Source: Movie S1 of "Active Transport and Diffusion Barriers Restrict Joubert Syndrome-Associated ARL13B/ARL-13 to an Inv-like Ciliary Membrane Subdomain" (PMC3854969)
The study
The authors use C. elegans sensory neurons and mammalian cells to study how ARL-13, a membrane-associated small GTPase linked to Joubert syndrome, is delivered to and kept in a part of the cilium. In the worm they use live imaging, photobleaching and mutants.

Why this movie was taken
It is part of the basic description of how ARL-13 behaves in normal cilia. It shows an amphid (head) channel cilium of a living wild-type larva at the first larval stage (L1) expressing ARL-13::GFP, the only marker. Single panel, shown in grey with what appears to be inverted contrast (darker = more GFP signal). Captured at 3 frames per second and described as real time; the file has 11 frames, so about 0.33 s apart if none were dropped. No clock or scale bar is visible in the frames supplied. Neither the caption nor a label says which end of the cilium is the base or tip, or what the dark areas at the image edges are.

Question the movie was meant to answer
How does the ARL-13::GFP signal along the cilium behave over a few seconds in a young larva?

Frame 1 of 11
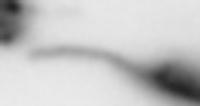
An amphid channel cilium is the sensory ending of a head neuron's dendrite, a membrane-covered microtubule axoneme that reaches toward the pore at the nose. Beyond the transition zone, a middle segment of doublet microtubules leads into a thinner distal segment of singlets. In worm cilia, kinesin-2 motors carry intraflagellar transport (IFT) trains outward at roughly 0.7 to 1.3 µm/s and dynein returns them. ARL-13 is held on the membrane by lipid anchoring, and in adult worms it concentrates in the middle segment. A membrane protein like this could spread by diffusion, ride IFT trains, or be confined by barriers. The movie can show whether any ARL-13 moves as visible packets in a young larva: a train would advance about 0.2 to 0.4 µm between frames.

At the start, ARL-13::GFP lines a slender, gently curved process with weak, fairly even signal and no clear discrete particle. The process widens into a far more strongly labelled region, so ARL-13 is unevenly distributed, although overlapping cilia may add to that signal. That region could be an ARL-13-rich ciliary segment or a bundle of cilia, or the swollen dendrite end, so I leave base and tip unassigned. A single frame cannot separate a static pool from one that is exchanging rapidly.

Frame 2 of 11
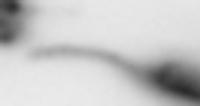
ARL-13 keeps the same distribution over this third of a second: the slender process stays weakly and almost continuously labelled, and the step up to the strongly labelled region stays in place. No packet of ARL-13::GFP can be followed along the process. A faint enrichment nearer the narrow end, about a tenth above its surroundings, stays close to where it was, so it does not behave like a train on the move.

The strongly labelled region, the slender process and the separate structure beyond the narrow end have all paled by about 4 to 7%. A shared loss of this kind is what bleaching of GFP would give, so I do not read it as ARL-13 leaving any one place.

This stability does not mean the molecules are still. A membrane channel in worm cilia diffuses at about 0.03 µm²/s (PMC9300729), so ARL-13 could probably spread a tenth of a micrometre or more in this time without altering a steady profile, and an IFT train carrying only a few copies could be hidden in the diffuse pool. A real train should keep advancing in one direction over the next frames.

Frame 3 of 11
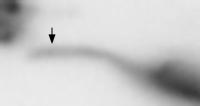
The authors' arrow now picks out a site near the narrow end of the slender process, presumably where they judged an ARL-13::GFP particle to begin its run. ARL-13 there is about a tenth denser than in the neighbouring membrane on either side, a weak local peak without sharp edges, so I take this as a candidate IFT-associated packet and not yet as a demonstrated one. If it is cargo on a train, only a small share of ARL-13 is riding, against a larger pool spread along the membrane. A fainter peak already lay at this spot in the last frame, so the candidate has not visibly moved yet. A second enrichment of similar strength lies about four process widths ahead, toward the strongly labelled region, so such peaks are not unique to the marked site.

The strongly labelled region, the process and the separate structure beyond the narrow end have again paled together, by about 5 to 6% each. Equal fading in all three favours bleaching over ARL-13 moving out of one of them.

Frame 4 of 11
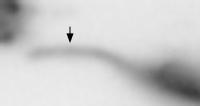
A small share of ARL-13 may now be moving along the cilium toward the strongly labelled region. The authors' arrow has advanced that way, and the membrane beneath it carries a weak peak, less than a tenth above the profile and a little denser than the membrane on both sides, while the arrow's previous position has fallen back to average. A second faint enrichment, nearer the bend, also lies further toward the strongly labelled region than the one seen ahead of the arrow last time, by a little over one process width. That is what motor-driven packets would do, although at this low contrast neither match is secure.

The arrow's step is about two apparent widths of the process. If optical blur makes that width about 0.25 to 0.3 µm, the step is 0.5 to 0.6 µm in 0.33 s, rather faster than the usual IFT speeds, but without a scale bar this is only a guess. With base and tip unassigned, I cannot call it anterograde or retrograde.

Most ARL-13 remains a continuous membrane pool, so any transported fraction is small. One step cannot exclude noise; continued advance would strengthen the case.

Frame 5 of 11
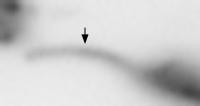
A small packet of ARL-13 probably continues along the cilium toward the strongly labelled region. The membrane beneath the authors' arrow and just ahead of it is now nearly a fifth denser than expected for this stretch, while the membrane behind has become paler than average. The enrichment lies about one and a half process widths beyond its last marked position. A second step in the same direction fits motor-driven transport on an IFT train better than diffusion, which would tend to spread a local excess both ways. The contrast has also risen, which a single small packet moving unchanged would not explain.

One reason is probably overlap. The dense stretch is almost two process widths long and reaches the place where the second enrichment lay in the last frame, so the two can no longer be told apart and part of this patch may not have travelled. The course of the cilium itself has not measurably changed, which makes head movement an unlikely cause of the new pattern. Most ARL-13 remains a continuous pool, with no visible gain in the strongly labelled region.

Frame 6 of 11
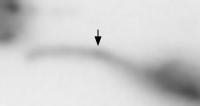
The ARL-13 packet probably advances a third step toward the strongly labelled region, and this is the clearest view of it so far. A short patch nearly a quarter denser than the usual profile now lies directly beneath the authors' arrow, while the membrane around the arrow's previous position has fallen back close to average. The arrow has moved about one and a half process widths, slightly less than in its last two steps. Continued advance in one direction at a similar pace is what a motor-driven IFT train carrying some ARL-13 would produce, whereas diffusion would blur the patch and slow its net advance.

One caution remains. The membrane here was already dense in the last frame, at the forward end of the long patch, so part of this ARL-13 may not have travelled. A local tilt of the cilium in depth could also raise apparent density, but the path of the process is unchanged to within about a seventh of its width, so the frames give no sign of a flexure.

Even at its clearest the patch is a modest excess, so most ARL-13 still sits in the continuous membrane pool.

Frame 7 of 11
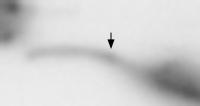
The ARL-13 packet probably takes a fourth step toward the strongly labelled region. The denser patch, still almost a fifth above the usual profile, now lies under or just behind the authors' arrow, and the membrane at its previous position has fallen back close to average. Membrane about a tenth paler than usual now separates the patch from the strongly labelled region, which makes it less likely to be just the edge of that pool. The arrow again moves about one and a half process widths, matching its last step, as expected for a motor-driven IFT train. If that width is about 0.25 to 0.3 µm, the pace is roughly 1.1 to 1.4 µm/s, within the range reported for IFT-dynein light chains moving in either direction in the distal segment (PMC3112216), but this remains a guess without a scale bar.

The patch gives the process a slightly angular outline there, which a local excess of ARL-13 would produce by itself. The path of the cilium has moved by less than about a tenth of its width, so a travelling flexure has little support, though a tilt in depth cannot be excluded. The strongly labelled region shows no gain, and most ARL-13 stays in the continuous membrane pool.

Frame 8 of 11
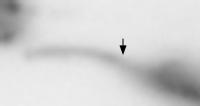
The ARL-13 packet no longer keeps up with the authors' track. The denser patch is still visible, about a tenth above the usual profile, but it lies where it was in the last frame, about one and a half process widths behind the new arrow. Beneath the arrow the membrane is slightly paler than usual, and no distinct patch replaces it. Only further on does density climb into the strongly labelled region, across a gap that remains paler than usual.

The excess has roughly halved, so some ARL-13 may have moved on in a packet too faint to see here, while the rest stayed or spread by diffusion. A pause of the train, or a patch that was never on a train, would look similar. The arrow again moves about one and a half process widths, so the authors' tracking implies a steady, motor-like pace, but this step rests on their judgement alone. The strongly labelled region pales only at the rate shared by the rest of the field, giving no sign of measurable ARL-13 delivery.

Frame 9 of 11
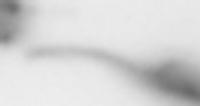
The ARL-13 packet can no longer be found. The authors' arrow is gone, so their track ends after five steps, about 1.7 s. The patch itself supported four of those steps and was last seen about three process widths short of the strongly labelled region, a spot that is now back to average. The steady run in one direction favours IFT-type transport over diffusion, but arrival at the larger pool was not seen.

The membrane where the process joins the strongly labelled region has gained several per cent relative to the general fading, and the edge of that region reaches a little further toward the process. An arriving packet could do this. However, the change is broad, and the strongly labelled region has also shifted very slightly toward the process, which explains part of it. I therefore cannot say whether ARL-13 left its train, stopped or continued inward.

At the opposite, narrow end, a new patch appears that is almost a fifth denser than usual, comparable to the tracked packet. It could be another packet starting out, but a single view gives no motion. The rest of the slender process keeps its continuous, weak ARL-13 pool.

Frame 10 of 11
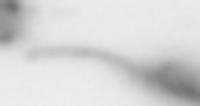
ARL-13 keeps its overall distribution after the tracked run, with a weak continuous pool along the slender process and a much larger one in the strongly labelled region. Once the general fading is allowed for, the small gain where the two meet has lasted into this frame. Lasting density there would fit ARL-13 added by an arriving packet, but a slight shift of the strongly labelled region toward the process also persists and could supply part of it, so I do not count it as delivery. The packet itself remains untraceable, since a few copies entering so large a pool would be undetectable whether they stayed on the train or were released.

A new short patch, about a fifth denser than usual and as strong as the tracked packet, has appeared midway along the process. The patch seen at the narrow end in the last frame has gone, but it would have had to cover about five process widths in one interval, roughly three times the tracked pace, so the two are probably not the same train. Either short-lived local enrichments of ARL-13 arise and vanish in place, or a packet has come into view between samples. The process is not visibly depleted, consistent with most ARL-13 residing in the membrane.

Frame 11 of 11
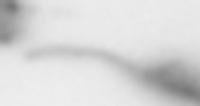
ARL-13 ends the movie distributed much as it began, with a weak continuous pool along the slender process and a far larger one where the process widens. The patch that appeared midway along the process has weakened by about half and has not advanced; if anything its remainder lies about half a process width back toward the narrow end. It therefore behaves like a brief local fluctuation of the membrane pool, or noise, and not like a packet on the tracked course. Enrichments as strong as the tracked packet can thus appear without a followed path, so the case for transport rests on several steps lining up and not on the density of the patch.

The junction with the strongly labelled region keeps its slight relative gain. Its deeper part and upper flank have paled only as fast as everything else, so nothing shows ARL-13 moving out of them.

Over about 3.3 s, the best reading is one probable IFT-like run by a small share of ARL-13 against a stable membrane pool that is fading by bleaching. Without base and tip marked, its direction stays unassigned, and exchange within the pool would need photobleaching to measure.

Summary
ARL-13 is a lipid-anchored GTPase of the ciliary membrane. In principle it can diffuse, be confined by barriers or ride IFT trains driven along the axoneme by kinesin-2 and dynein. In this L1 cilium, ARL-13::GFP keeps a two-level pattern for about 3.3 s: a weak, continuous pool along the slender process and one almost three times stronger where it widens. From about 0.67 to 2.3 s (frames 3–8) the authors' arrow follows a site moving toward the strongly labelled region in five steps. A denser patch, roughly 8 to 24% above the usual profile, travels with the arrow for the first four (frames 3–7) and is clearest in frames 5–7. In frame 8 the patch stays behind, weaker, while the arrow moves on; by frame 9 it is gone, about three process widths short of the larger pool. The junction with that pool gains several per cent from frame 9 and keeps it, but a slight shift explains part of this, so delivery is not shown. Signal in the process, the strongly labelled region and the structure beyond the narrow end falls together to about 56–61% of its start, along a smooth decay, as bleaching would give. Most ARL-13 therefore appears to be a membrane pool, with probably a small share transported.

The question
The movie answers it partly. The ARL-13::GFP distribution is stable apart from bleaching (compare frames 1 and 11), with one probable particle-like run in frames 3–7. A run this consistent is unlikely from random unevenness: shuffling the frame order matched it only about once in a hundred, and no comparable run appears in the opposite direction. Its persistence in one direction favours IFT-like transport over diffusion. Against it, patches as dense appear without a followed path in frames 9 and 10, and the patch of frames 5–6 may include a second enrichment already lying ahead. The steps shorten from about two process widths to one and a half. If that width is 0.25–0.3 µm, the mean pace is about 1.2–1.5 µm/s, nearer reported retrograde or distal-segment anterograde IFT (about 1.1–1.3 µm/s) than middle-segment anterograde IFT (about 0.8 µm/s) (PMC3112216), but without a scale bar this is a guess. Anterograde cannot be told from retrograde without a marked base and tip. With no IFT marker, train association is inferred. One run gives no frequency, and steady signal cannot show how fast the pool exchanges.

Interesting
1. ARL-13 drops sharply between the widened region and the slender process. The process could be a thin distal segment leaving an ARL-13-rich middle segment, or a single cilium joining a bundle: in adults the bases of amphid channel cilia are staggered over about 3 µm (PMC3965213). The run would be retrograde in the first case and anterograde in the second. ARL-13 localisation is described as dynamic and dependent on larval stage (PMC4263411), so its confinement may still be developing. Confidence is high in the step, low in its cause. Single-neuron expression with transition-zone and axoneme markers, imaged from L1 to adult, would test it.

2. The transported share looks small, and the process is not lastingly depleted behind the candidate packet. ARL-13 may bind trains only briefly, with diffusion supplying most of the pool, as found along the cilium for the channel OCR-2 (PMC9300729). Confidence is low to moderate. Two-colour kymographs with an IFT protein, IFT-motor mutants and photobleaching one segment would separate transport from diffusion.

3. Patches as dense as the tracked packet appear at the narrow end in frame 9 and midway along the process in frame 10, without moving on. They could be brief membrane clusters, trains sampled too sparsely, or noise in a dim, bleaching cilium. Confidence is moderate that they are there, low on cause. Faster imaging beside an IFT marker and a uniform membrane marker in the same cilium would test this.

